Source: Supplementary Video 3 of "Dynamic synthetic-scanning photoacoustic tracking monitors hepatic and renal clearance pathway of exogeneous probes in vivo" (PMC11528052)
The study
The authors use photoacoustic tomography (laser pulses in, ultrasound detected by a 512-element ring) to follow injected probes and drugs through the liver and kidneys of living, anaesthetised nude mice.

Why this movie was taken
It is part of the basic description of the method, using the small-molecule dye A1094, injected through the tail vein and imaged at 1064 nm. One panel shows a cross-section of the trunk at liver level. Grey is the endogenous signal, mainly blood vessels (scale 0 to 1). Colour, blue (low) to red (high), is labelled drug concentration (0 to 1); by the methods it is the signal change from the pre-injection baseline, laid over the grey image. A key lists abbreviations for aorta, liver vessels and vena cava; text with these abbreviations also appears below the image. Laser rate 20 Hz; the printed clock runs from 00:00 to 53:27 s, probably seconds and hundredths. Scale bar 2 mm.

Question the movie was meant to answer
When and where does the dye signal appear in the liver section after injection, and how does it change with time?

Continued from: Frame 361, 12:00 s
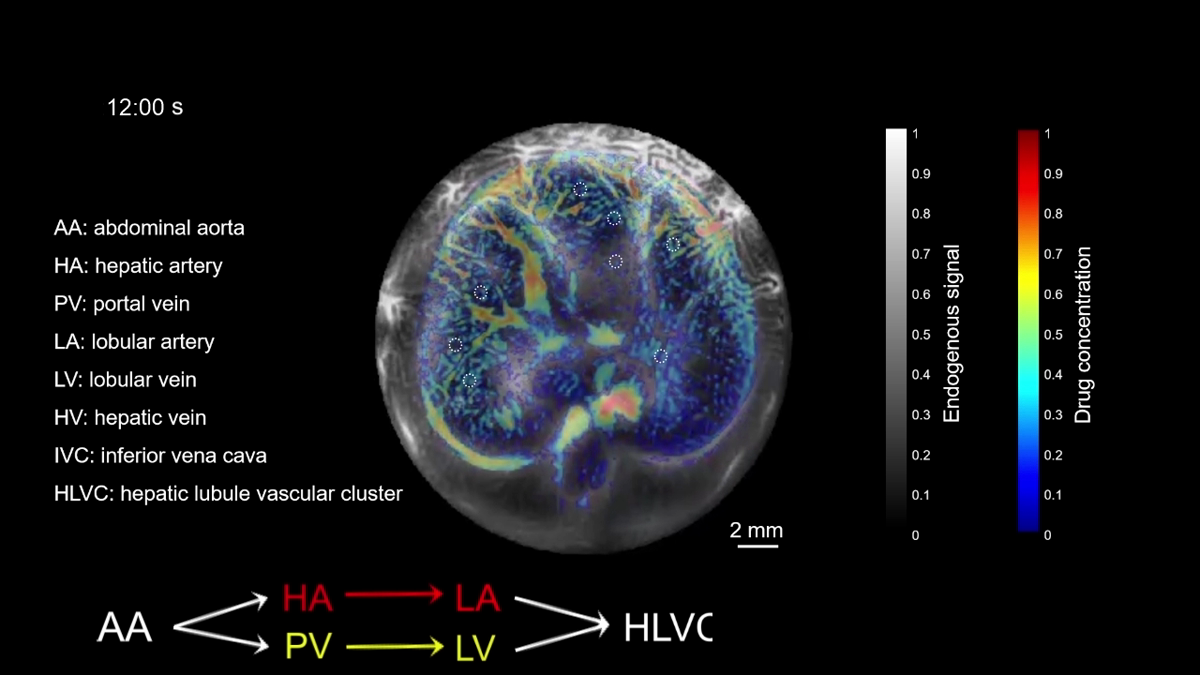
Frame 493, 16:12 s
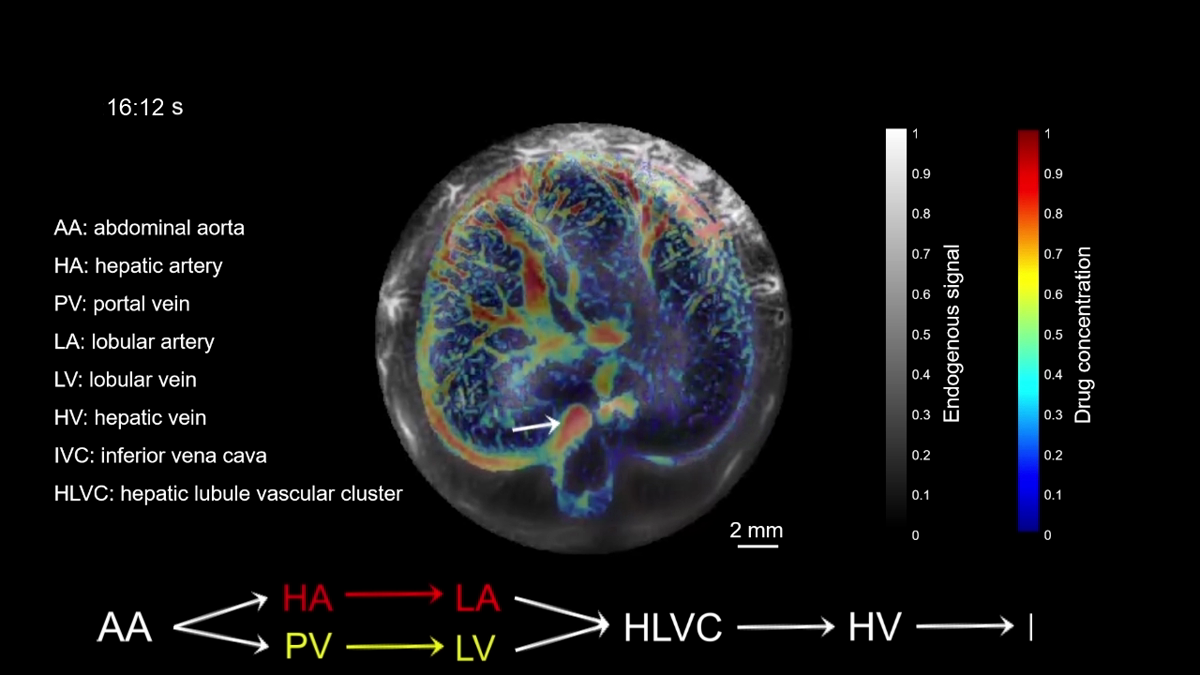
A1094 is probably shifting from arterial delivery toward venous return. After the breath, the liver resettles, then its hilar trunk and branches climb for about three seconds, the trunk to about 0.9. The vessel beside the trunk, arrowed as the hepatic vein (HV), rises from about 0.55 to 0.8, and the oval in front of the spine, arrowed as the next vessel and presumably the vena cava, rises from about 0.55 to 0.85. The two climb together, the oval usually level with or ahead of the HV, so the drawn step from HV to vena cava is not resolved in time.

The aorta passes its peak. Its mean signal stays above 0.8 until about 15:21, but its core near the top of the scale shrinks from about 0.5 mm² to almost nothing by 16:09, as a passing bolus would. A final drop, to about 0.55, is less secure: it comes with an abrupt shift of the whole section just after a breath, as aorta-side margins fade and deep branches appear.

Liver outflow is plausible but unproven, since the HV was already labelled and rises with the trunk. The vena cava label leaves a puzzle: tail-vein dye should cross that vein before the aorta, yet the oval did not brighten first, even before the map began. The inbound dye may have passed before the movie or been missed. Parenchymal uptake remains unshown.

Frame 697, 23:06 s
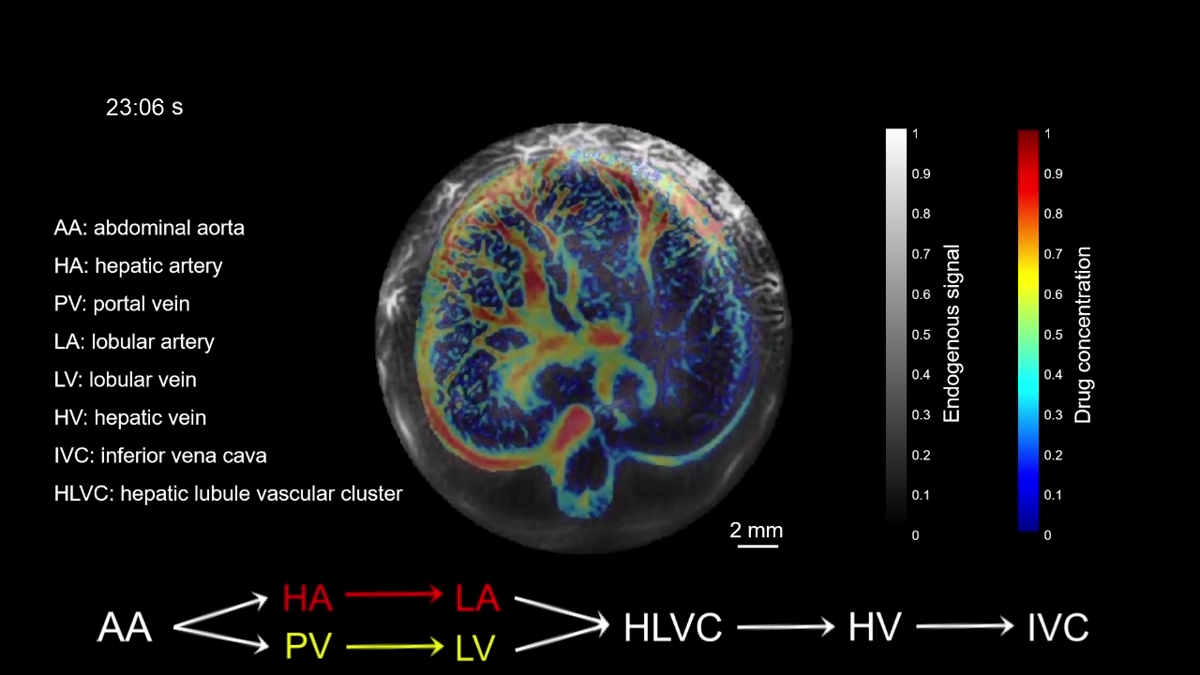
A1094 is now concentrated on the venous side of the circulation and in the liver's large vessels, as the arterial bolus passes. The oval in front of the spine, which the completed IVC label now identifies as the vena cava, rises to about 0.9 by 20:15 and fills more of its outline. The aorta shrinks in place, from about 0.55 to near baseline by 22:00. During a brief breath-like excursion at 18:21 its signal grows again while the vena cava dims, and just after it the aorta drops further, so tissue position clearly affects how much aortic dye is seen.

The hilar trunk stays near 0.9 and its connections strengthen. The curved signal in front of the aorta fills out along the front wall of the ring-like structure seen before the dye, so it may be a vessel loop or the vascular wall of a hollow organ. Around 21:00, fine branches appear in the deep aorta-side lobes together with a jump in the nearby body wall and another abrupt shift, so a new resting position explains them better than filling.

One thing does not fit simple washout: dye-rich caval blood should return to the aorta within seconds. Near-baseline aortic signal therefore suggests that movement or signal processing exaggerates the loss. Caval blood also drains the hindquarters and kidneys, so liver outflow and hepatocyte uptake remain unproven.

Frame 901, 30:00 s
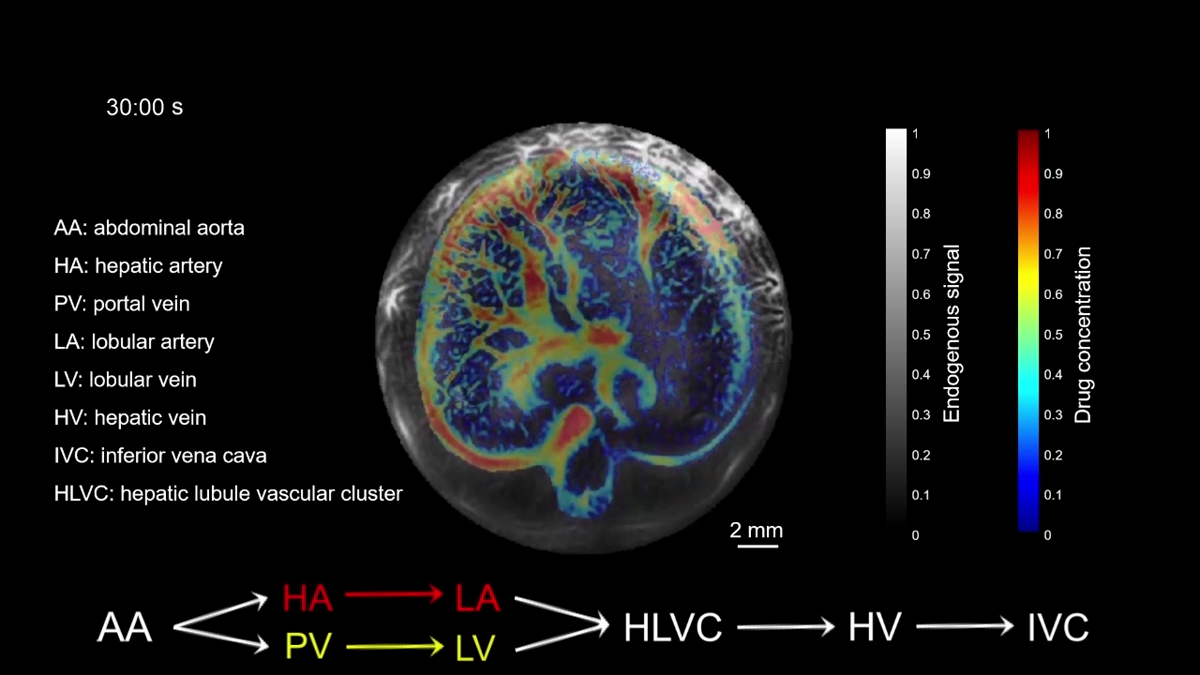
The liver circulation has reached a near-plateau, with A1094 probably mixing through recirculating blood rather than passing as a sharp bolus. Over about seven seconds the vena cava and the hilar trunk both stay near 0.9, while the opposite-lobe branches and the curved signal in front of the aorta hold their level and position. Inflow and outflow of dye are therefore roughly balanced in these large vessels.

The aorta's position stays near baseline, which mixed blood should not allow: an artery fed by dye-rich venous return should carry similar dye. This strengthens the case that motion or processing hides aortic dye.

On the aorta's side, signal along the outer lobe margin fluctuates and ends broader, with streaks near 0.4 to 0.5, while the deep branches fade, return and fade again. Small positional shifts fit these reversals better than slow filling of vessels. Between the vessels of the opposite lobes, the low signal that had risen with the branches stays flat near 0.18, so it too has plateaued; a level that stops rising when the vessels do fits small-vessel blood better than continuing hepatocyte uptake, which remains unshown.

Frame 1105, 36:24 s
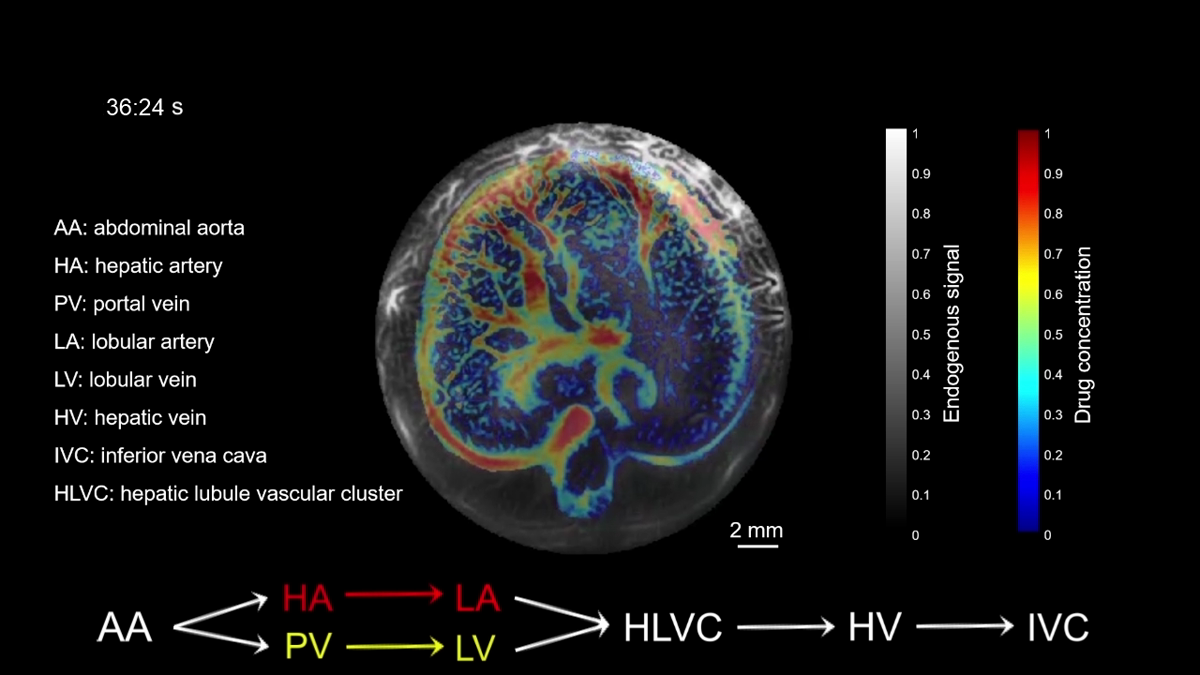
A1094 still circulates through the liver at a near-steady level. Over almost seven seconds the vena cava, hilar trunk, opposite-lobe branches and curved signal in front of the aorta all nearly hold their level and position, as expected if recirculating dye enters and leaves these vessels at similar rates. The aorta stays near baseline, still unexplained by mixed blood.

Only the aorta-side lobes change clearly. Around 32:09 their deep branches reach about 0.3 to 0.4 while the outer-margin signal thins. By 35:21 those branches have almost vanished and the margin is broad and speckled, and part of this then reverses. Such opposite, reversible changes fit a lobe sliding through the plane, perhaps pushed by breathing or the stomach, better than vessels filling.

Tissue between vessels shows no sustained rise. Hepatic clearance of dyes usually takes minutes or longer; another 1064 nm dye stood out in the liver only after hours, once it had left the blood vessels (PMC9535324). This short plateau therefore neither supports nor excludes later hepatocyte uptake.

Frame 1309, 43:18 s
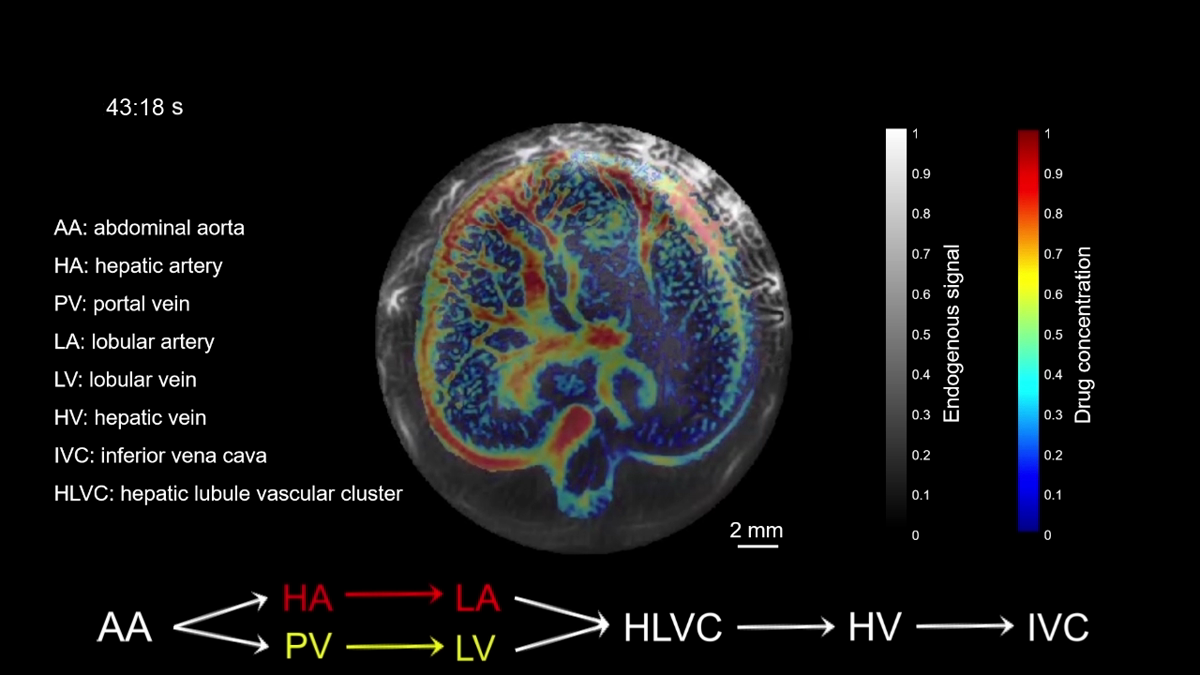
A1094 remains near steady state in the liver's large vessels, now for about 20 seconds on the clock. At a cardiac output near 9 mL/min, measured in anaesthetised mice (PMC8891648), and roughly 2 mL of blood, one circuit averages about 14 s, so recirculation can maintain this level if the clock shows true time. The vena cava, hilar trunk, opposite-lobe branches and curved signal in front of the aorta keep their level and position. The aorta's site stays low, about 0.2, still at odds with mixed blood.

The aorta-side lobes repeat their earlier exchange: deep branches return by about 37:27, fade over several seconds and are nearly gone by 42:15, as the outer margin broadens to about 0.5. This recurrence strengthens the case for a lobe sliding through the plane, on a slower timescale than the brief breaths; gastric contraction or a drifting resting position are possible causes.

Specks in the tissue between the hilar trunk and vena cava rise late, to about 0.3, but they rise when the margin broadens and had been fainter when the deep branches showed. They therefore move with the same exchange, and tissue displacement explains them better than small-vessel filling. Without a wider, lasting parenchymal rise, hepatocyte uptake remains unshown.

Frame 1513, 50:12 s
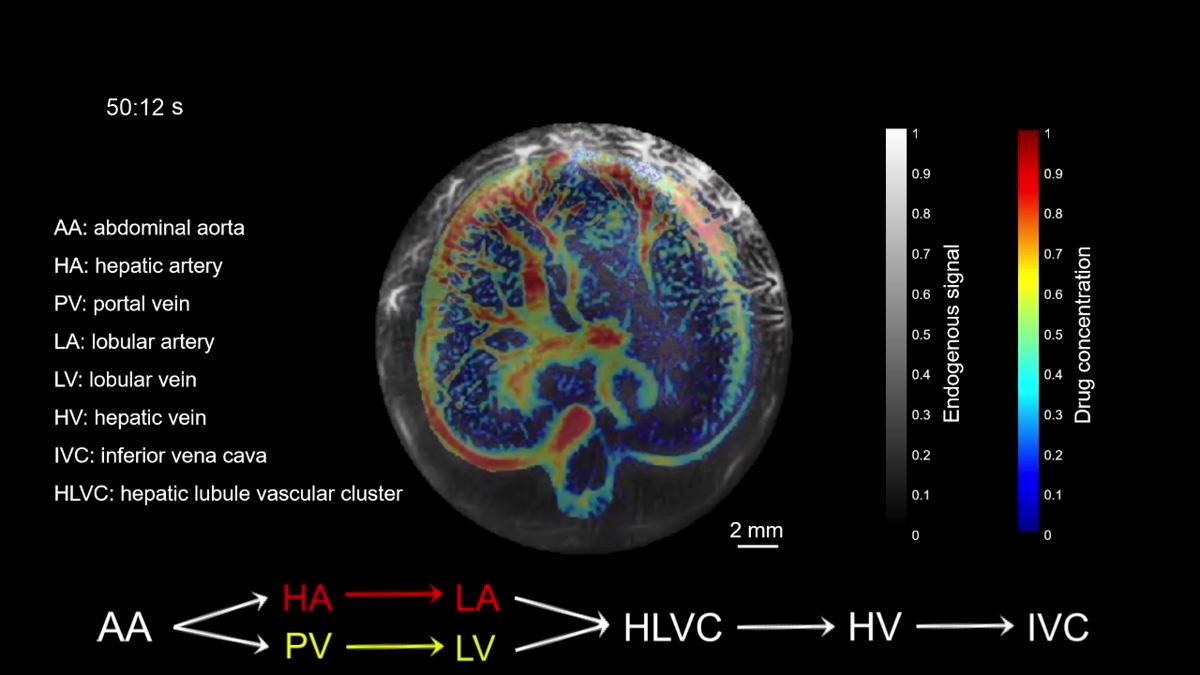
A1094 stays near steady state in the liver's large vessels for another seven seconds, so recirculation probably still balances delivery against outflow. The vena cava, hilar trunk, opposite-lobe branches and the curved signal in front of the aorta hold their level and place. The aorta's site reads only about 0.2 to 0.3, partly from the tail of the curved signal reaching it, still unexpectedly low.

The aorta-side lobes go through the same exchange again, and here its rhythm is clear. The outer margin thins and the deep branches appear, at about 0.3 to 0.4, within a single image at 46:09, during an abrupt jolt of the section. The margin then broadens again, thins with a second jolt at 48:15, and rebuilds over about two seconds while the branches fade, without net gain. An abrupt reset followed by a slow return fits tissue moved by a breath and then relaxing through the plane, better than filling.

The specks between the hilar trunk and vena cava fade with the first reset and come back as the margin rebuilds, so they belong to this movement and are weak evidence of small-vessel filling. Hepatocyte uptake remains unshown.

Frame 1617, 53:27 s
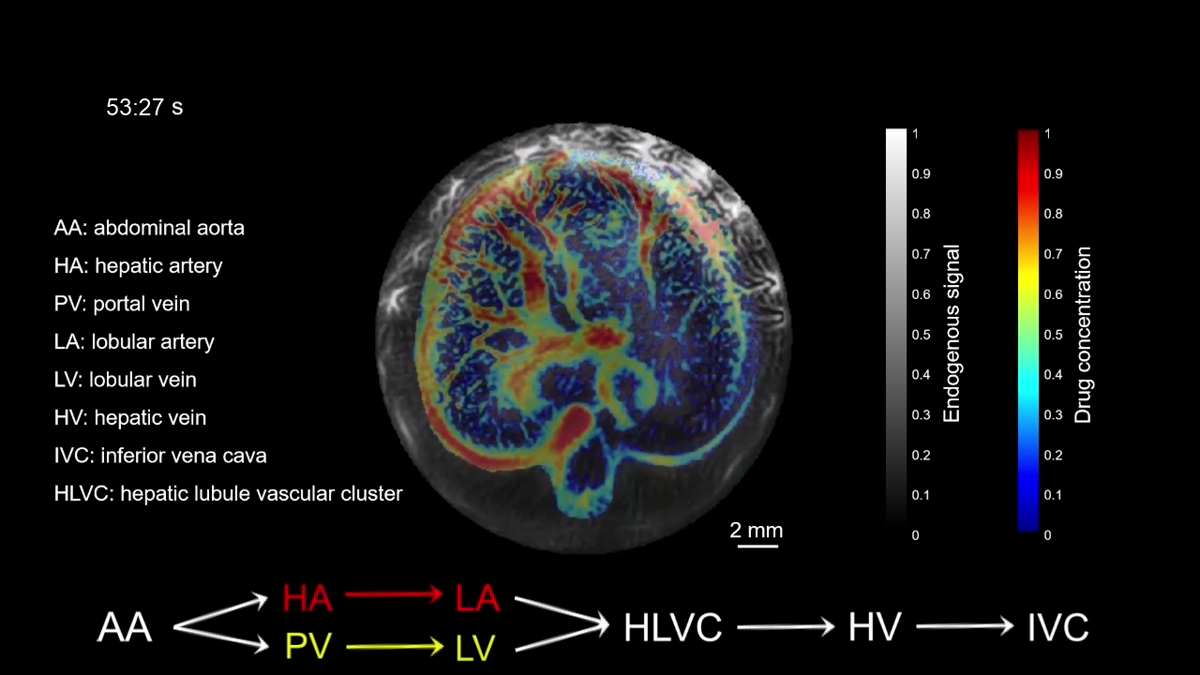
A1094 ends the movie still near steady state in the liver's large vessels: the vena cava, hilar trunk, opposite-lobe branches and curved signal in front of the aorta keep their level and place. The aorta's site still reads low, at odds with mixed blood.

The aorta-side lobes exchange signal once more. Their margin broadens and holds for about two seconds while the deep branches stay nearly absent, unmoved by a jolt of the section at 51:12. With the next jolt, at 53:24, the margin thins and faint deep branches return, to about 0.3. These jolts now recur about every 2.5 s on the clock and are probably breaths, which often, though not always, reset the slow drift. Twenty-four breaths a minute would be slow: rates from under 60 to about 110 are reported in anaesthetised mice (PMC11004241). The images change eight times a second while the laser fires 20 times, so the movie may run slower than life.

Overall, the movie supports early arterial arrival, filling of the large liver vessels together with the vena cava, then a plateau. It does not establish the drawn lobular and hepatic-vein steps. Without a lasting parenchymal rise across the plateau, hepatocyte uptake remains unshown but not excluded.

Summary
The liver receives portal and hepatic-arterial blood, passes it through leaky sinusoids past hepatocytes, and drains through hepatic veins into the vena cava. The section starts unlabelled (00:00). A vessel beside the spine, probably the aorta, brightens at 02:09 and is near the top of the A1094 scale at 02:12, as expected for a bolus that has crossed the heart and lungs. The largest trunk in the lobes opposite the aorta fills from about 05:21, the vessel labelled hepatic vein from about 06:06 and the vena cava from about 06:27. All then climb in steps, the trunk to about 0.9 and the vena cava to about 0.85 by 16:12. Brief breath-like excursions (08:09, 12:00 and probably 10:24) create false diffuse signal that clears within moments. The aorta's high-signal core shrinks between about 10 s and 16 s, and its signal is near baseline by 23:06. From about 23 s to 53:27, the large liver vessels and vena cava hold a near-plateau, probably maintained by recirculation; only the aorta-side lobes keep fluctuating.

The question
The movie answers this partly. A1094 signal appears first in the probable aorta (brightening at 02:09, drug signal at 02:12), then in the opposite-lobe trunk and branches (from 05:21), then, within about a second, in the vessels labelled hepatic vein and vena cava (from 06:06 and 06:27). The vena cava reaches about 0.5 by 08:03 and 0.9 by 20:15. Signal then persists in these large vessels to 53:27, while the aorta's is lost.

The order is least certain at the start, because the map switches on abruptly at 02:12 with many vessels already weakly labelled. The hepatic vein and vena cava rise together, so the drawn order between them is not resolved; the arterial–portal split and the lobular step also rest on the authors' labels. Tail-vein dye should cross the vena cava before the aorta, but no such passage is seen. Caval signal also includes blood from the hindquarters and kidneys. Neither hepatocyte uptake nor clearance is shown. Times are clock times: images change eight times a second while the laser fires at 20 Hz, so the movie could run up to 2.5 times slower than life.

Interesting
1. The aorta reads near baseline at 23:06, and low thereafter, while the vena cava stays near 0.9. Mixed blood should not differ so much. During a breath-like shift at 18:21 aortic signal partly returned, so displacement contributes (fairly confident); but the aorta in the paper's kidney-level movie (Supplementary Video 4) also keeps its signal only from about 6 to 16 s, so a very high first pass followed by a level the display barely registers is another possibility. Respiratory gating, unsubtracted traces and timed arterial and venous samples would test this.

2. Low signal between opposite-lobe vessels rises with those vessels, from about 0.03 before 05:00 to 0.15 by 08:03 and 0.19 by 13 to 16 s, then stays flat to 53:27. The deep aorta-side lobes stay much lower, so this is not noise added everywhere. It fits sinusoidal or other small-vessel blood reaching a plateau, but spread from vessels is possible (moderate confidence). Comparing a dye confined to blood, blocking hepatocyte uptake and imaging for minutes could separate blood from uptake.

3. The deep aorta-side lobes stay weakly labelled and exchange signal with their outer margin: one fades as the other grows. Many resets coincide with abrupt jolts about 2.5 s apart, probably breaths, with slow drift between. Tissue sliding through the plane is likely (fairly confident); unequal portal supply could add to the asymmetry. Multi-plane imaging with respiratory and gastric monitoring, plus portal injection, would distinguish them.

